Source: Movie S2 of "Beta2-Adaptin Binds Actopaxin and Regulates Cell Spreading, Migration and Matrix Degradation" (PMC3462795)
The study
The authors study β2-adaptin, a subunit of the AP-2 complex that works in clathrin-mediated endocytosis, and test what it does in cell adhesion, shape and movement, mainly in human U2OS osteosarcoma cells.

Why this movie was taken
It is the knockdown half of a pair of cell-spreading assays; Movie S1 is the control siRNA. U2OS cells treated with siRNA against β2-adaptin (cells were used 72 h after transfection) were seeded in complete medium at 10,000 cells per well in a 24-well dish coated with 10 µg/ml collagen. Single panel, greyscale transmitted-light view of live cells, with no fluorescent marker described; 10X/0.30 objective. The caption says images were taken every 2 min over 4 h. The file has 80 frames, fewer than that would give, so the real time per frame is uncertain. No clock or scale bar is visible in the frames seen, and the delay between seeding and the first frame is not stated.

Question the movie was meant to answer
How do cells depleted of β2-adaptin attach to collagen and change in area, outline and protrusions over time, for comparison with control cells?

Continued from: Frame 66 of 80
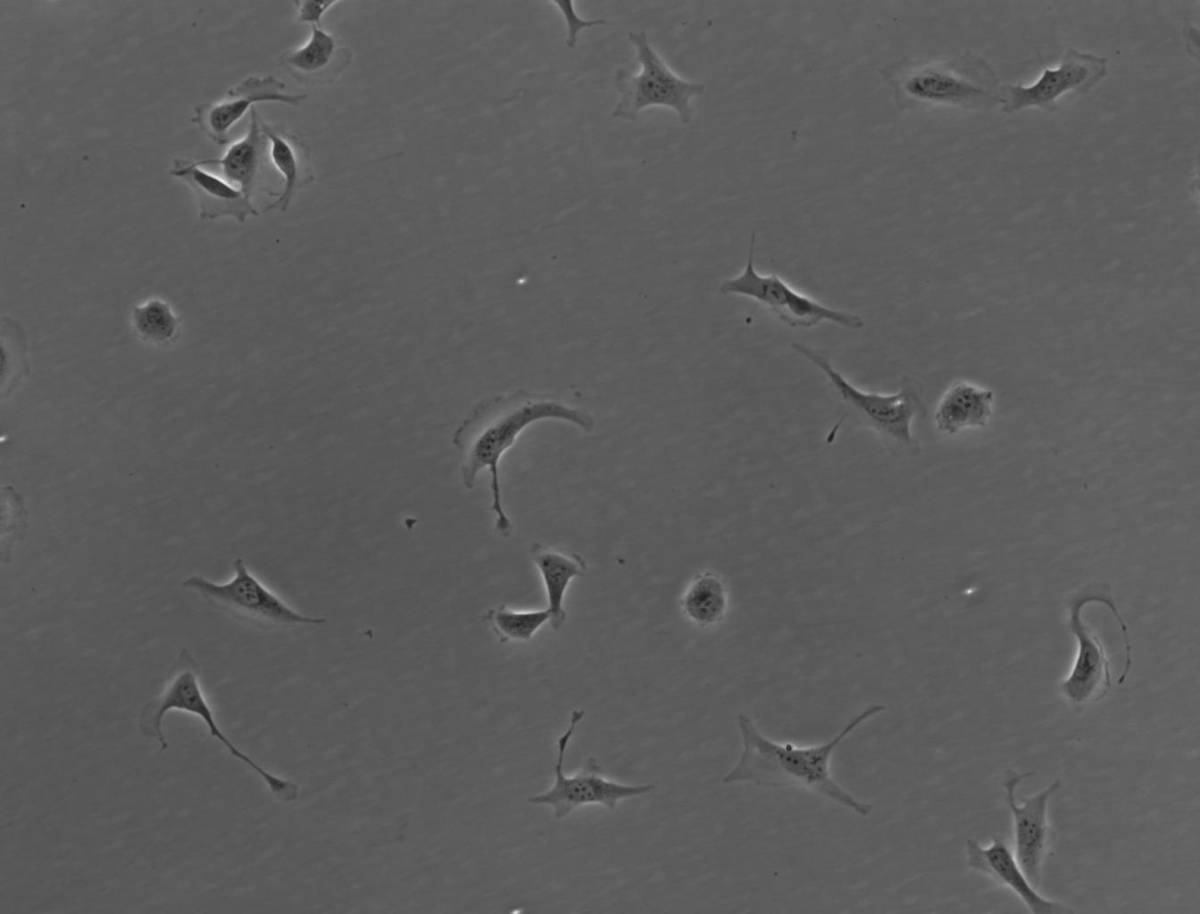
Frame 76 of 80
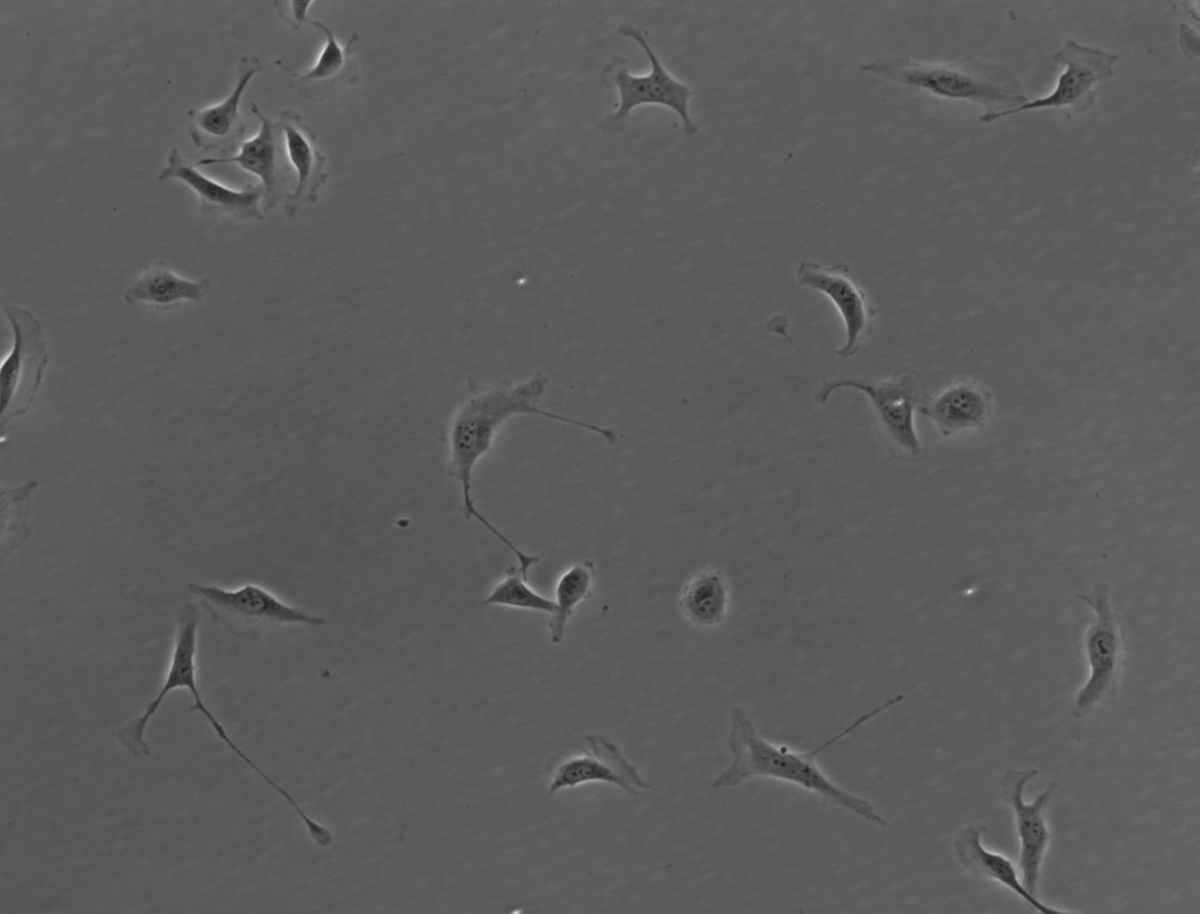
Long-held rear arms are now resolving in different ways, so adhesion release is slow in many of these cells but not abolished. The arch cell's foot let go after its long hold, and the thread was recovered within a few frames, leaving a spindle. The bottom-centre cell raised a lamella around the base of its beaded upper arm, then absorbed the strand. The wedge-shaped cell recovered its lower bead and upper arm, drew in a side process and became a crescent.

The crescent cell's upper arm, by contrast, thinned to a straight thread while its fan-shaped foot crept away from the body. Foot and cell remain linked by a barely visible strand, so this end probably protrudes and may be close to separating. The central cell's body drew away from two thinning arms whose feet also crept outward, the lower one coming up against a daughter cell.

The compact upper-left cell notched, became a crescent, then elongated, so its contraction was reversible. One of the two unspread cells now touches the crescent cell but has barely widened. The other is still round, but its outline is slightly larger and its bright rim weaker, so it is flattening very slowly. The daughters remain in contact.

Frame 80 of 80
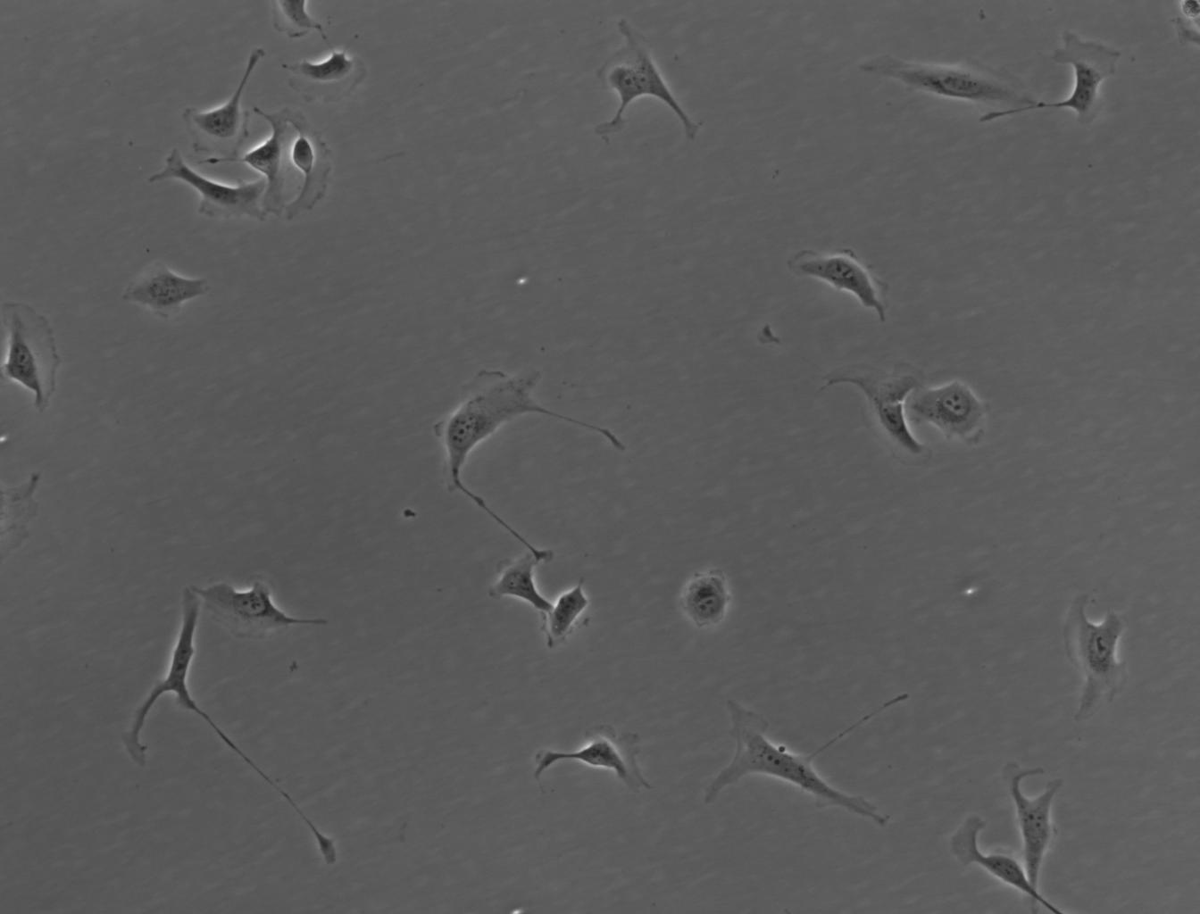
By the end, most cells still cycle between protrusion and contraction rather than settling into one stable polarity. The compact cell beside the crescent cell has finally flattened into an angular, wider shape, so its spreading was delayed rather than absent. Contact may have helped, but one case cannot show that. The other compact cell barely changed in this interval; it is still round, though flatter and about a third larger in outline than at the start.

The wedge-shaped cell quickly withdrew its lower end, while the left-edge cell advanced a broad lamella and brought its body behind it. The lower-right cell broadened and notched at one end. The central cell's body and both feet moved farther apart, supporting protrusive arm tips, and one daughter lengthened toward the lower foot. The daughters still touch.

The crescent cell lost the last visible strand to its creeping foot, which then shifted and compacted as a separate fragment. A thread probably parted between two ends that were moving apart, although a strand too thin to see cannot be excluded. Overall, these siRNA-treated cells attach, spread, divide and migrate, often with lingering arms, but this movie alone cannot say which features depend on β2-adaptin loss.

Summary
Spreading couples integrin grip on collagen to actin-driven protrusion, with myosin II contraction opposing it. AP-2 normally helps internalise membrane receptors, including some integrins, and in U2OS cells AP-2-marked flat clathrin lattices are also adhesion sites (PMC10225744). Only cell shape is visible here, so these molecular roles come from other work. Times are approximate: 2–3 min per frame, counted from the first frame.

At frame 1 most cells were attached but compact, or discs with thin skirts. By frame 21 (about 40–60 min) many had flattened, and several had retracted one side to become crescents or fans with arms. From frames 31 to 66 (about 1–3 h) cells moved, reversed polarity and drew out arms, which were variously reabsorbed, beaded or stretched until their feet became isolated. A cell below centre rounded at frame 41 and cleaved by frame 48 (about 1.6–2.4 h), and its daughters had respread by frame 56. A top-edge cell had almost certainly divided earlier. By frame 80 (about 2.6–4 h) many cells were elongated, one late cell had flattened and another was still round.

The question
Cells given β2-adaptin siRNA attach to collagen, and most enlarge from compact bodies or discs (frame 1) into flattened, polarised shapes (frame 21). The area covered by cells in the field rose about 1.4-fold by frame 21 and 2-fold by frame 80. Outlines became crescents, triangles and spindles, and protrusions included broad lamellae and long arms (frames 48, 66 and 80). In the Movie S1 control field, measured the same way, covered area rose similarly at first but levelled off near 1.5-fold, and more cells stayed round (5 of 13 separate outlines at the end, against 1 of 10 here). Knockdown therefore did not abolish attachment, spreading or motility, and these cells ended wider and more elongated than the controls shown. This is only suggestive: there is one field each, outlines include some bright rim and touching cells, seeding delay and depletion per cell are unknown, and three control cells had rounded to divide by the end. Control cells also switch protruding sides and draw long or beaded tails, so neither is unique to knockdown.

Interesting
1. Many apparent tails have advancing feet. The central cell's lower foot crept outward early (frames 21–31 and 37–54), as did the feet of the crescent cell's upper arm (66–77), the bottom-left cell (56–80) and the central cell's later arms (66–80). Two such feet ended as isolated fragments once their strands vanished. These ends may be competing fronts rather than slow rears. The movement is clear, its cause uncertain. Imaging F-actin and paxillin in control, knockdown and rescued cells would test this.

2. The central cell changed its protruding side repeatedly (frames 21, 31, 48 and 66). Its polarity may be unstable, perhaps through altered Rac or integrin trafficking, but a control cell also switched sides. I am confident of the reversals, but not of an AP-2 link. Tracking many cells with a Rac biosensor, with controls, would test it.

3. Daughters respread within about eight frames of cleavage, while the nearby compact cell gained only about a third in outline over the whole movie. Retained adhesions or retraction fibres may speed respreading (PMC7614879); the compact cell may differ in health, cell cycle or depletion. The contrast is clear but involves few cells. Integrin imaging, viability and cell-cycle reporters, and single-cell β2-adaptin staining would separate these.

